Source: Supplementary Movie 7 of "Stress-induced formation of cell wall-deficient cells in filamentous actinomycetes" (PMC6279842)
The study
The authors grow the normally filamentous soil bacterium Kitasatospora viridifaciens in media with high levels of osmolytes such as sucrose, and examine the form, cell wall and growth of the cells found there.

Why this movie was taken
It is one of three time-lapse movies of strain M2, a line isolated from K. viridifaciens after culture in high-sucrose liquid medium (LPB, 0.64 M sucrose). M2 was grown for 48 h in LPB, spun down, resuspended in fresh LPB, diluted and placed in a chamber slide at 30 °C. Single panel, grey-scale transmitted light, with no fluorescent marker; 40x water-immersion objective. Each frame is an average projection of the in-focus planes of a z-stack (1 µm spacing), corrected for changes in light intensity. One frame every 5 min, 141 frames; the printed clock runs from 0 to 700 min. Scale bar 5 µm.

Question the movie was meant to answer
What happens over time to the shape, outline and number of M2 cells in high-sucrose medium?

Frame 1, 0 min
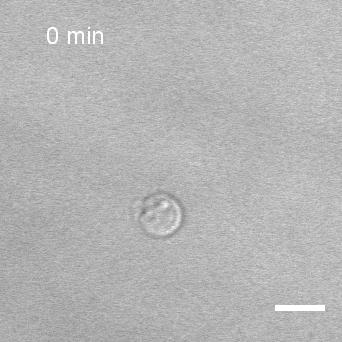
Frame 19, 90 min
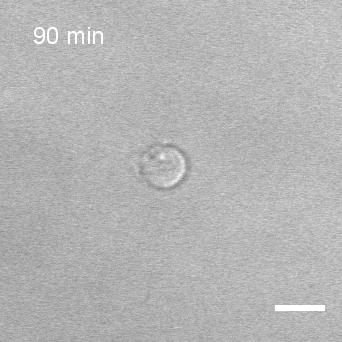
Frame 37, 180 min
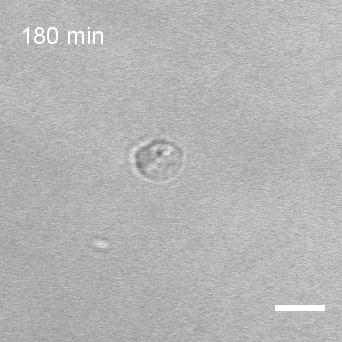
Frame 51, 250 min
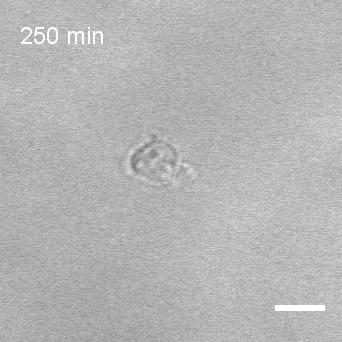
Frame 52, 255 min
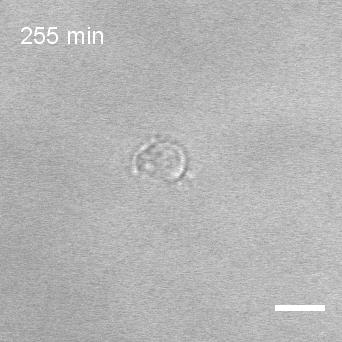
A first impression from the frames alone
The cell keeps a stable axis: a dark cap that barely deforms opposite the large outgrowths. The dark crescent of cytoplasm stays on the same side from the first hour to 700 min. That end keeps a curved or tapered outline while the rest of the envelope buds, caves in, tubulates and rounds again. A fully wall-less fluid membrane should not easily hold a tapered cap for hours. A patch of residual peptidoglycan, retained polarity proteins (DivIVA normally marks curved tips), glass adhesion or a dense internal body could mark this end. If so, M2 would keep some polarity without growing hyphae.

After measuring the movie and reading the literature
A wall-less bacterium's dense side stays put
In one of the three budding wall-deficient cells examined, dense material stayed on the same side for almost 12 hours while other parts of the surface budded and grew tubes, but nothing tested shows whether this is true polarity or just a settled cell with an off-centre dense interior.

The cause cannot be tested here: no wall, DivIVA or DNA label, no separate focal planes. And the finding did not repeat: a lasting dark side was seen in 1 of 3 budding mother cells.

In that one M2 cell, the persistent side is real. In frames 1-50 the interior's brightness axis keeps one direction (resultant 0.97), well above background. The left sectors from frames 17-48 still match at 0.74-0.82 in the last 30 frames, and fit their own angle better than any other (0.82 against at most 0.63). A patch test on all frames gives 0.70 for the cap at the end, 0.45 for the opposite side and 0.40 for background. Two dark spots deeper in the cell keep their place relative to the cap, within about 1 px in distance and 10 degrees in direction across epoch averages. So it is the inside, not only an edge, that fails to mix or turn.

The shape claim fails. Frames jump between focal planes and the cell turns dark or bright accordingly. The rim is close to circular early, and a left point of 0.2-0.4 um appears only around 245-295 min; the left rim is hard to trace. The cap's matched position moves by up to 0.5 um. Small blebs and a thin tube arise beside the cap, although the strongest late outgrowths are on the right.

Controls: a round cell in Movie 5 has no fixed dark side, so tilted light alone is not the cause. The Movie 5 mother keeps no side. The Movie 6 mother keeps the side away from its progeny until about frame 110, without a dark cap, then loses it.

The simplest reading is a settled cell with dense cytoplasm beside a clear lumen. Its early movement equals that of debris in Movie 5 (38 and 37 px, r = 0.99), as expected for a cell carried by the stage. Against it, later agreement is only 0.46-0.51, and the Movie 5 mother was also settled but kept no side. Inner vesicles in M2 are reported; a lumen in this cell is inferred. A wall patch is possible, since related cells show uneven wall stain, but L-form wall is mostly detached.

The paper prints this cell in Fig. 6f and marks only tubulation. Membrane foci of DivIVA in related L-forms are known. What remains new is one cell keeping its internal layout for nearly 12 hours: a modest lead, worth a wall stain and a z-stack.

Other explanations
1. Residual or partly rebuilt wall patch (about 15%). For: uneven wall stain on protoplasts and S-cells and some by L-forms in Fig. 2. Against: L-form wall is mostly detached; the left rim is not stably tapered; a thin wall does not explain a thick crescent with inner spots. Untested in M2 in the material I could read.
2. Retained polarity protein such as DivIVA setting the axis (about 7%). For: one or two membrane foci of DivIVA-eGFP in related L-forms. Against: not read out here; foci do not explain a micrometre-wide crescent; 2 of 3 mothers show no lasting dark side.
3. Two overlapping bodies at different heights, one dense and one clear (about 13%). For: apparent centre shifts about 4.5 px with focus. No z-stack to decide.
4. Tilted light or focus alone (about 5%). For: focus changes outline and darkness. Against: the Movie 5 round cell has no fixed direction.

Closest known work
Nearest: PMC8092295 (opened, passages): K. viridifaciens alpha L-forms have one or two DivIVA-eGFP membrane foci. Same: polarity protein retained without normal wall. Different: another strain, and no link to lasting shape or outgrowth sites in the passages read.
PMC6279842 (source, opened): the same cell, tubulation and inner vesicles; fixed side not described in the parts read.
PMC12585849 (opened, passages): DivIVA variants form foci in L-forms; role in return to walled growth.
PMC9500057 (opened, passages): L-forms with internal vesicles lacking cytoplasmic eGFP and DNA; no long-term side-keeping in the passages read.
PMC7264237 (search abstract only): vacuoles in enlarged bacterial protoplasts.
LEFT AS NEW: only that, in one tubulating M2 cell, the dense side and inner landmarks kept their layout for nearly 12 h.

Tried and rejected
- Threshold masks lost half the cell in dark-focus frames and included tubes later; rims in bright-focus frames were used instead and are ambiguous at the cap.
- Whole-cell dipole rejected for late times: it wanders because bright blebs enter.
- Landmarks were first measured in frames selected for cap darkness, which favours a lasting cap; repeated without selection with the same result.
- Fixed light direction as sole cause rejected with the Movie 5 round cell.
- The Movie 6 debris patch matched too poorly (0.24-0.66 away from its own frame) for drift correction, so the Movie 6 test is uncorrected.
- Movies 1-4 not opened: other strains or cell types by their descriptions.

